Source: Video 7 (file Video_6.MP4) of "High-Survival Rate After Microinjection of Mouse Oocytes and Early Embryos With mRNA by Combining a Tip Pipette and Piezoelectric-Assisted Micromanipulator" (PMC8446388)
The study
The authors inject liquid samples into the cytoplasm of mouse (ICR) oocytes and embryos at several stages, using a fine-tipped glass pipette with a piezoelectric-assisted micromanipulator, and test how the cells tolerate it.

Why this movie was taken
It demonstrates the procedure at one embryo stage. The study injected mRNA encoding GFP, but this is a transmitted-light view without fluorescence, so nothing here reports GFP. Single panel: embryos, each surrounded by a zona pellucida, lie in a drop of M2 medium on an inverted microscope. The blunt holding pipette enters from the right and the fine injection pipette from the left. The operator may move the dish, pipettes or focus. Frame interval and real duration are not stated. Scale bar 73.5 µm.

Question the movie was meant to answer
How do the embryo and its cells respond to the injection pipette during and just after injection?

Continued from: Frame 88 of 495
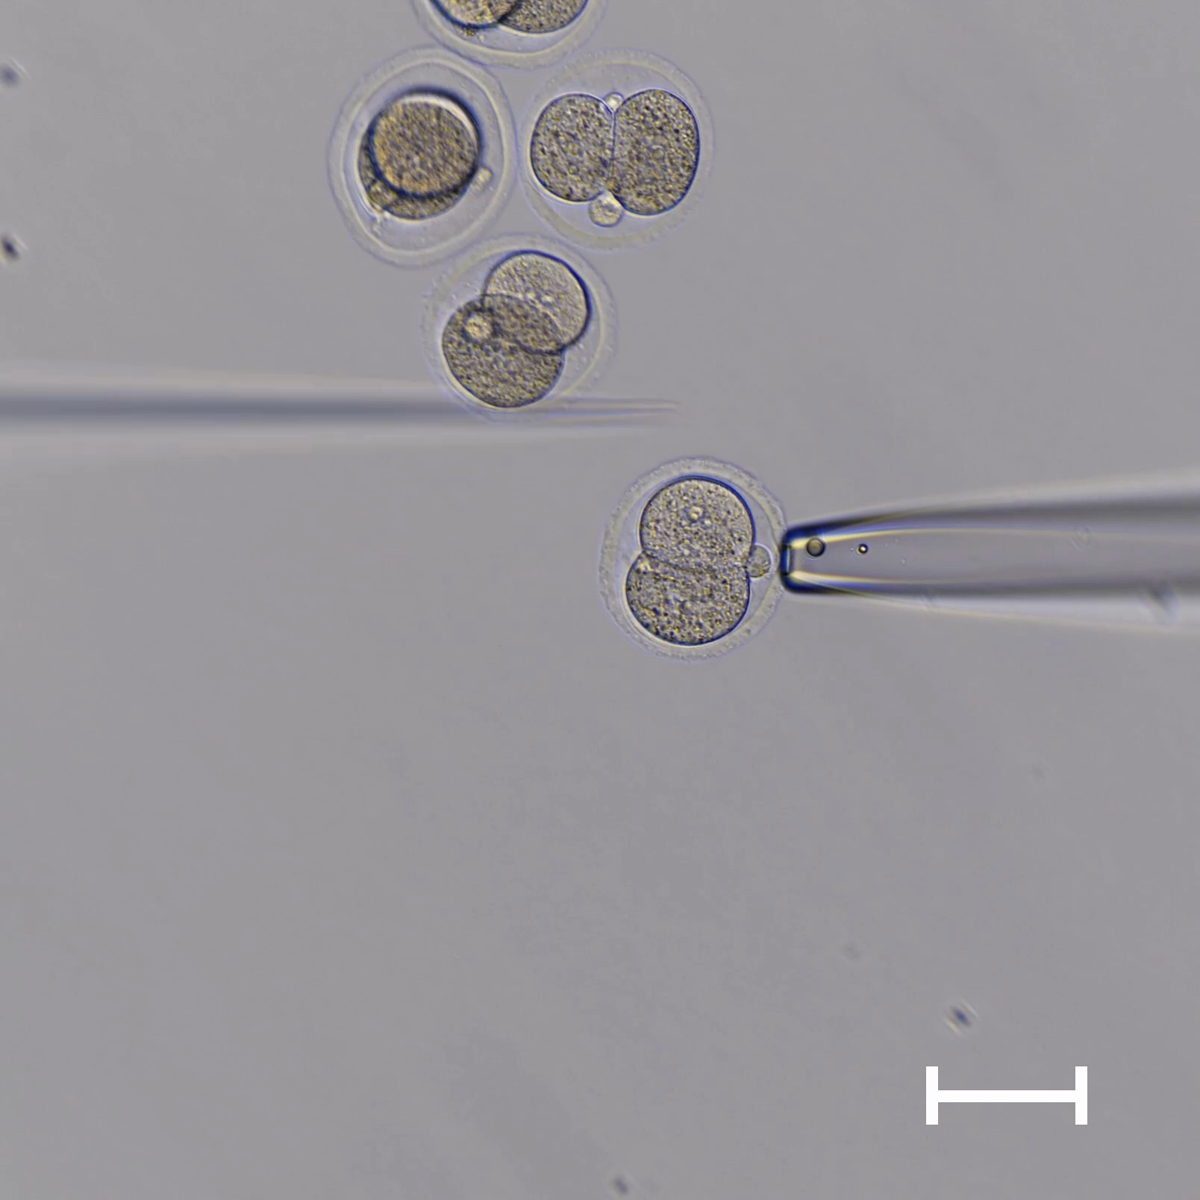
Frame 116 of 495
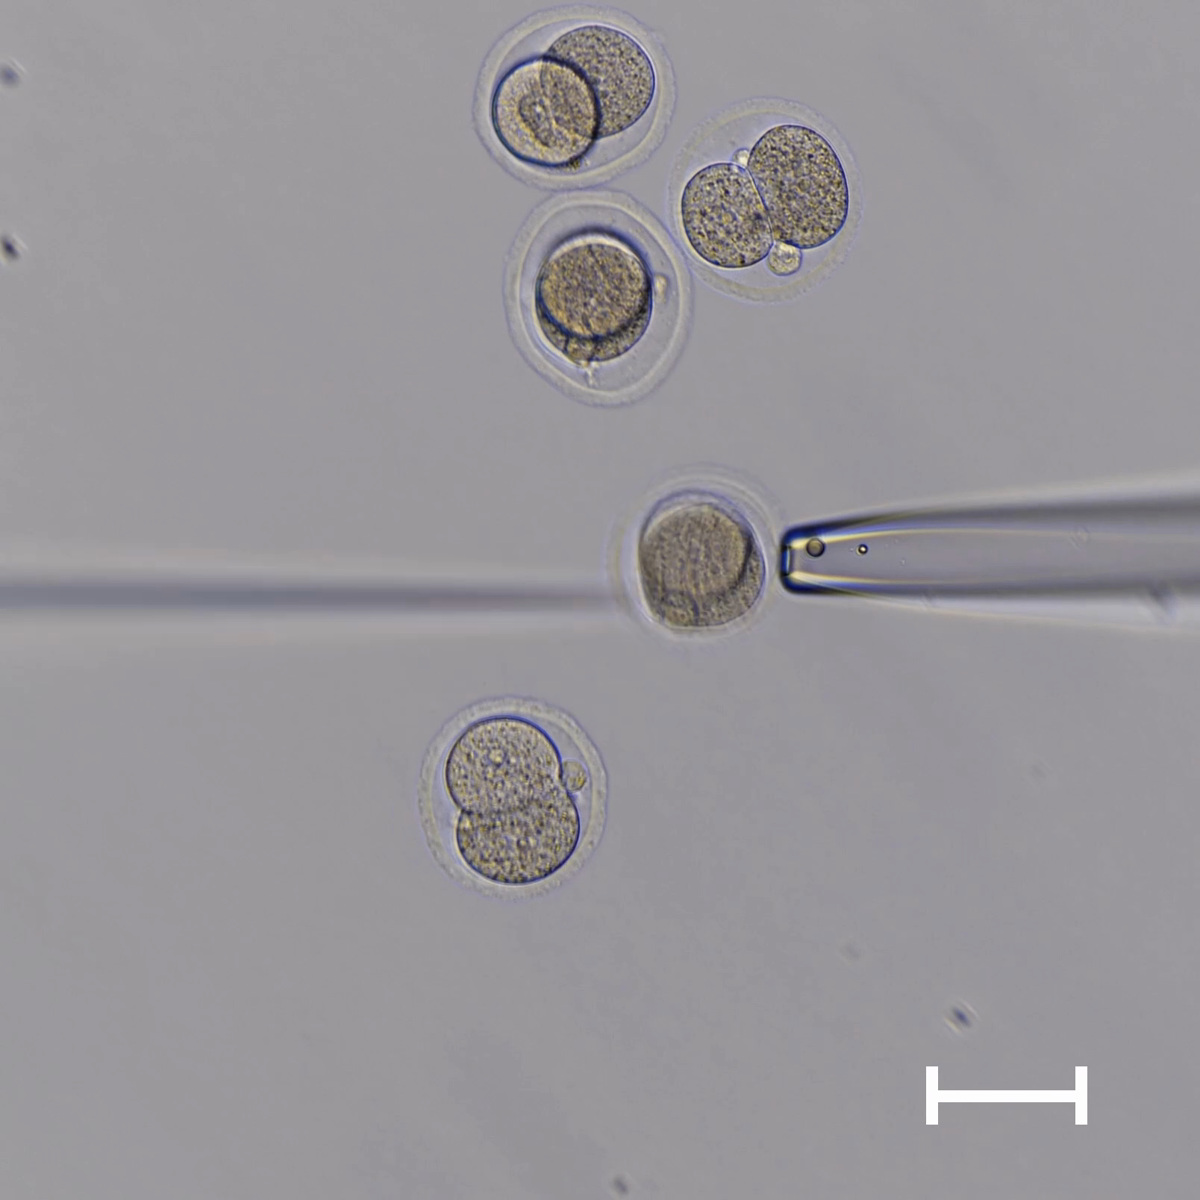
The first embryo has so far tolerated the procedure. Brushed away from the holding pipette by the needle, it lies free with both blastomeres unswollen, evenly granular and firmly joined, and its probable polar body still beside the furrow. An unsealed wound would probably have let the injured cell swell or lose cytoplasm by now, so either the membrane resealed or it was never breached; slow damage remains possible.

The nearest neighbour becomes the next target. After reaching the holder, it rolls so that its blastomeres, at first partly overlapping, stack almost completely along the viewing axis. The cells turn as a pair, with no sign that they have fused or shrunk. The needle, now overlapping the zona's edge in projection, probably caused this roll, so the hold is loose at this moment. Entry is not evident.

The parked embryo stayed still during most of the neighbours' transport, so local flow or needle contact, rather than a dish shift, probably moved them.

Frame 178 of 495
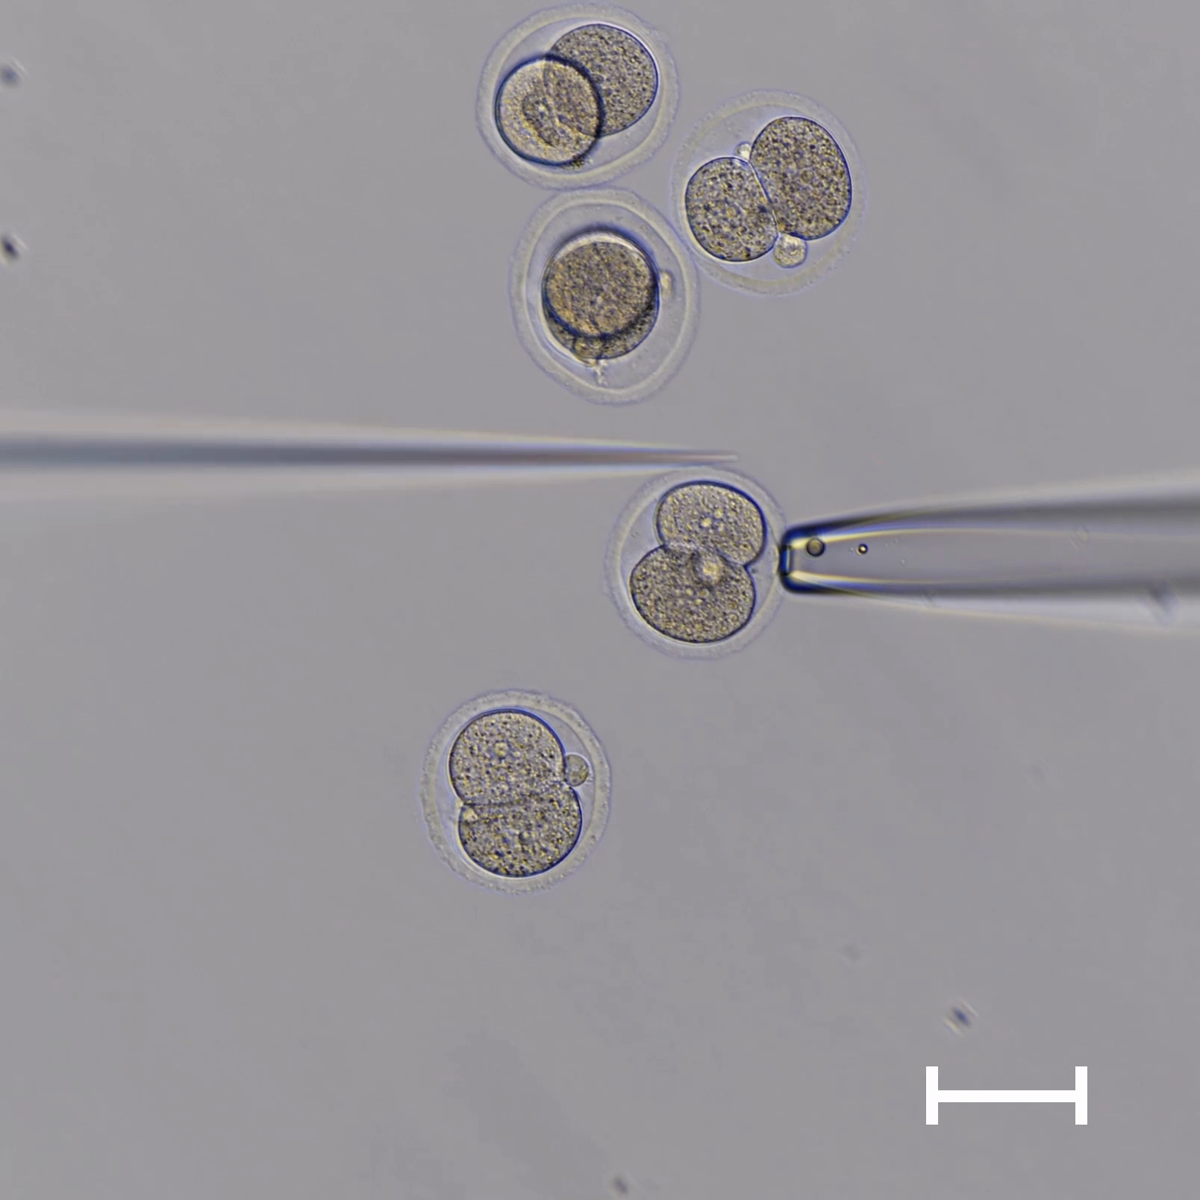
The second embryo takes the needle's push and recovers, just as the first did. Before contact it rolls from stacked to side by side, so both blastomeres become accessible, with a probable polar body now overlying their furrow. The cells turn as a pair, which supports passive rolling under a loose hold.

As the needle advances to the upper blastomere near the furrow, the upper cell shifts about 4 µm toward the holder, and the lower cell and the coat below it about 3 µm. The polar body lying over the furrow moves farther, about 7 µm, which suggests that the pair also rolls slightly under the needle. They stay displaced while the needle dwells there, and the cells return to within about 0.5 µm once it leaves. This suggests elastic yielding of the coat and cell cortex, but the tip could lie inside the cell or merely over it, and no spreading bolus proves delivery. Clustered pale spots in both cells were already there before contact, so they are not injected fluid. Both cells remain round, granular and attached, without visible swelling or leakage, so any wound has probably resealed. Slow damage cannot yet be excluded.

The first embryo remains unswollen and intact, with a crisp cell contact, which further weakens the case for rapid lysis.

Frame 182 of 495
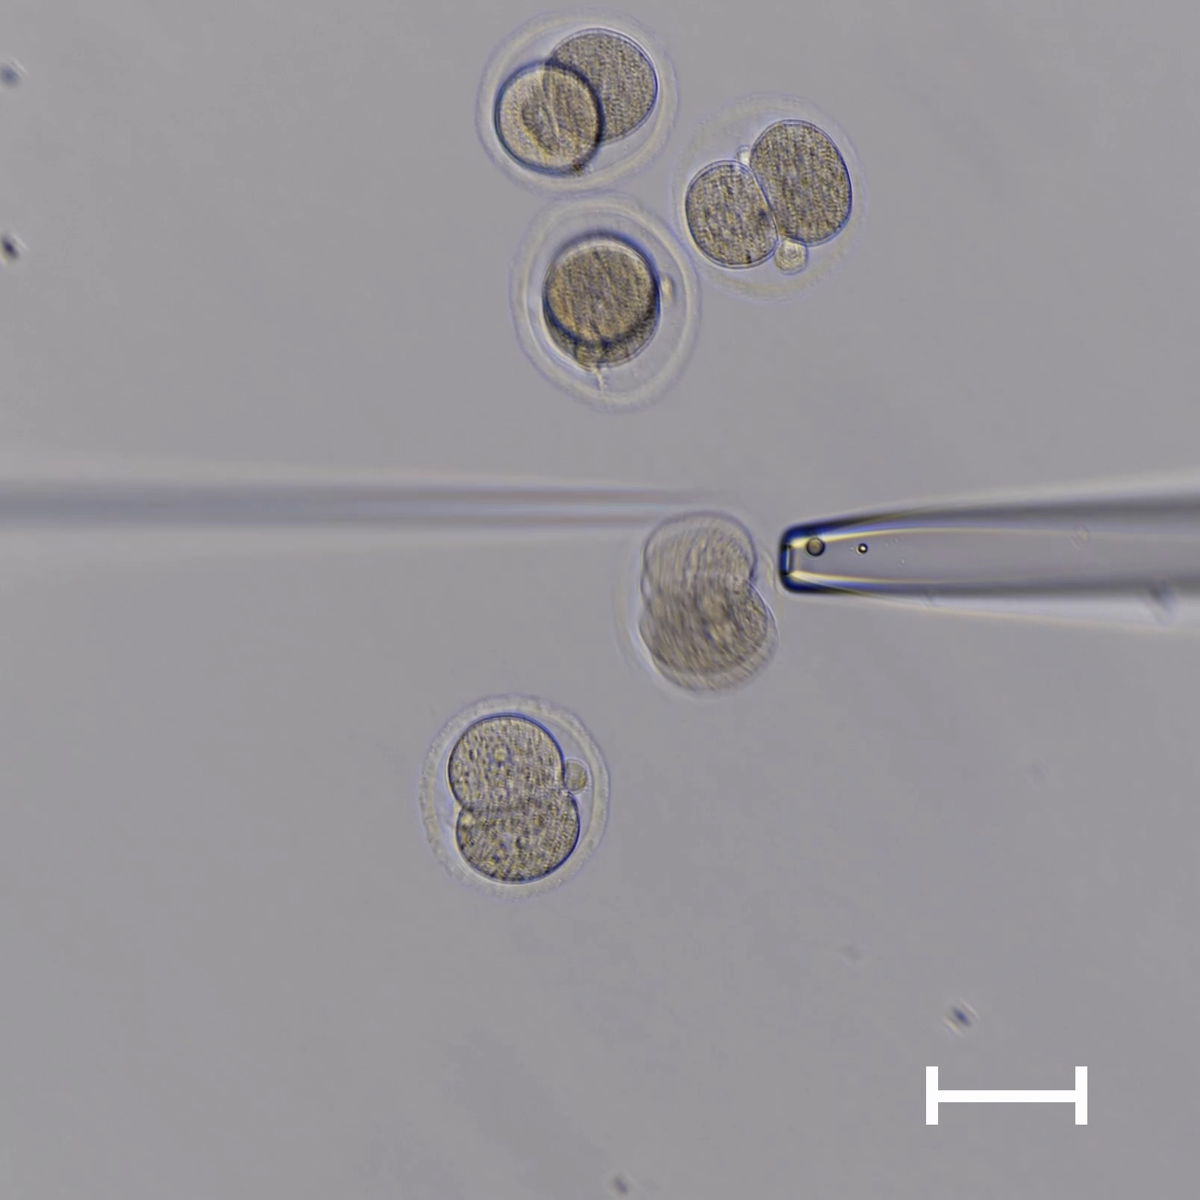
The second embryo is being swept off the holding pipette as an intact unit, probably to clear the way for the next one, much as the first was brushed aside. As the needle bears sideways on its coat, the embryo moves roughly 15–20 µm toward the parked first embryo, slowly at first and then quickly. Its blastomeres turn together, reversing the tilt of their axis, so their adhesion survives the roll. The easy release supports the earlier reading of a loose hold, with the zona probably passing the push to the cells through the perivitelline fluid.

The paler cytoplasm and doubled outlines come from motion and frame blending, so they are not evidence of lysis, and fine membrane damage cannot be judged here. No gross swelling or spill is evident.

The untouched embryos and the first embryo all shift about 3 µm the same way. A broad current from the needle's sweep or a slight dish movement could each produce this, and one step this small does not separate them. The first embryo remains intact and unswollen.

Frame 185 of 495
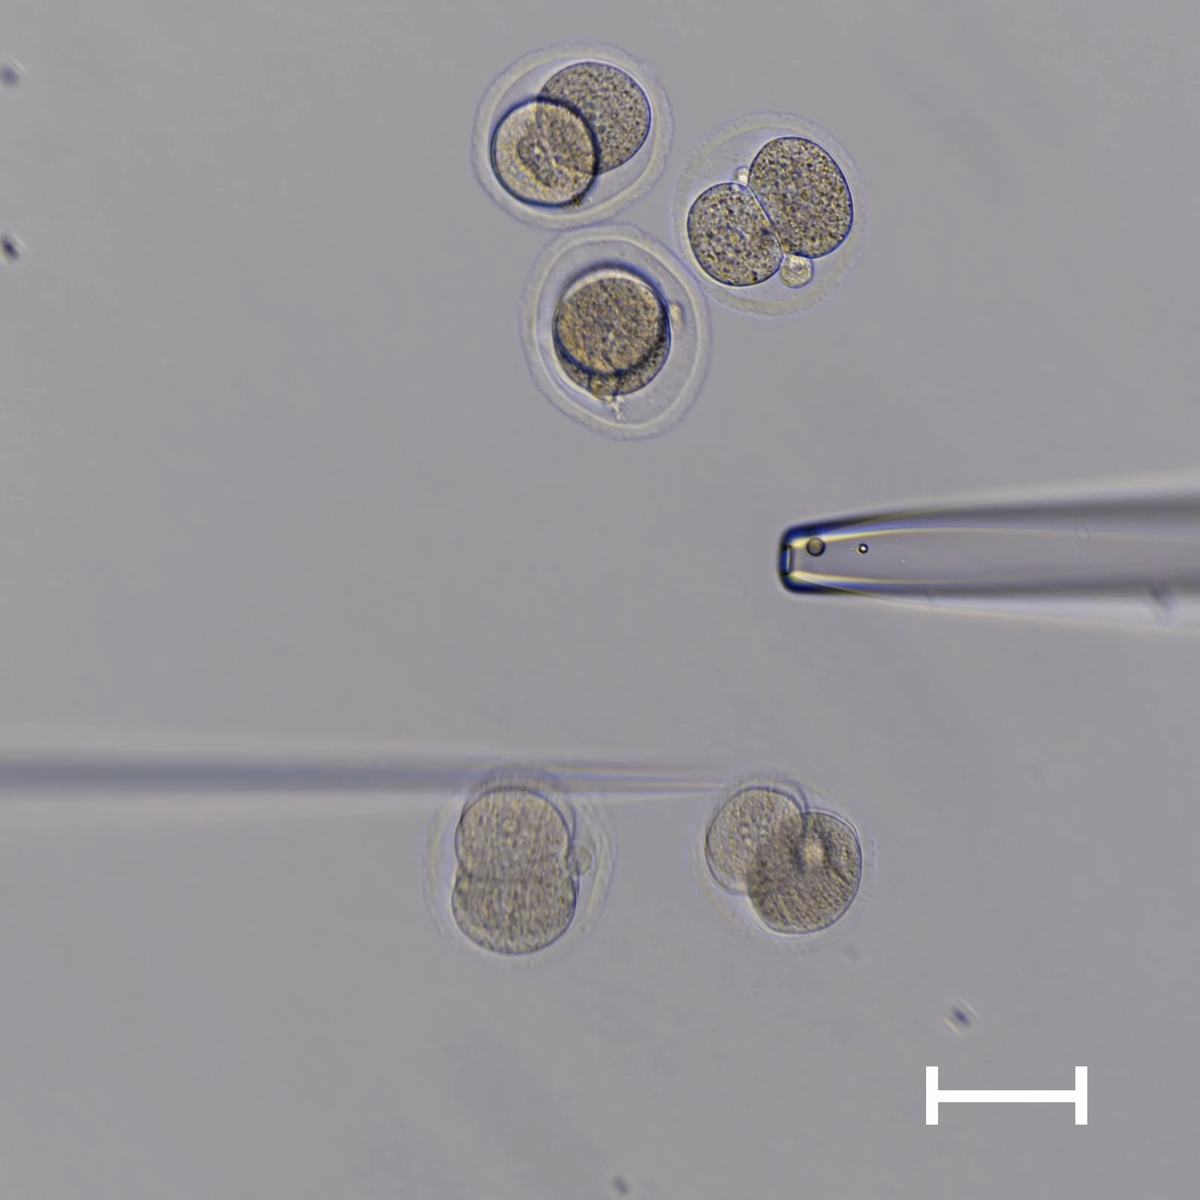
The second embryo has been swept well clear of the holding pipette, about 130 µm in all, and its two blastomeres stay joined. It moves in two quick steps, pausing while the needle lifts briefly. In the first step the pair rolls until the cells partly overlap in projection, and it then keeps that arrangement. Neither cell swells or spills cytoplasm, so membrane integrity and adhesion appear to withstand the handling. The pale round spot over the lower cell is probably the polar body seen through the overlap, rather than an injection wound.

The first embryo moves mostly in the second step, by about 30 µm, as the needle shaft crosses its coat in projection. Its cells remain paired, though blending hides fine damage.

The untouched embryos follow in matching steps but by unequal amounts, roughly 10–16 µm, while the holder stays still. This favours needle-driven flow over a dish movement.

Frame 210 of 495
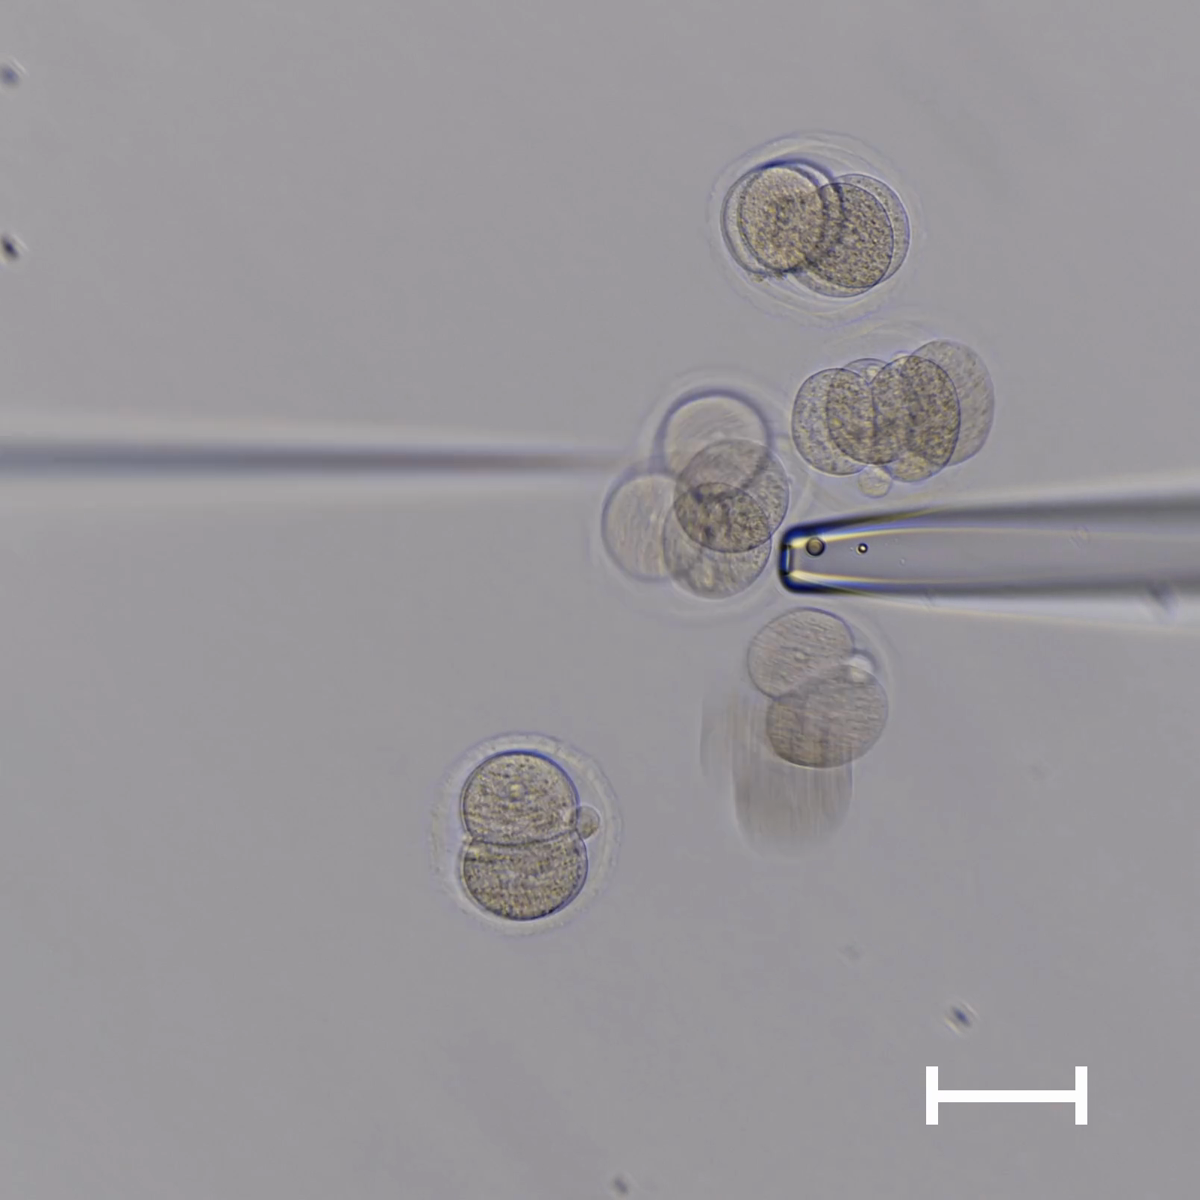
The operator is bringing in the third embryo, and all five embryos respond passively, as sealed two-cell units carried by their coats. As the needle sweeps behind them, the three untouched embryos travel roughly 110–125 µm toward the holder while the parked pair moves only about 10 µm, so local flow or needle contact is carrying them rather than a dish shift. The third embryo then rests at the holder with its blastomeres stacked along the viewing axis. The needle's next rapid pass seems to roll these cells apart. The four outlines there are probably two blended moments of one embryo, not a second cleavage, which takes many hours to reach in mouse.

The second embryo is drawn about 80 µm back toward the holder and turns, bringing the pale body from over its lower cell to the rim beside the furrow. This supports a polar body rather than a wound. Its cells remain joined without clear swelling; its paleness comes from blending. The first embryo also drifts but keeps its crisp contact and granular cytoplasm, so delayed lysis looks less likely. No new entry is visible.

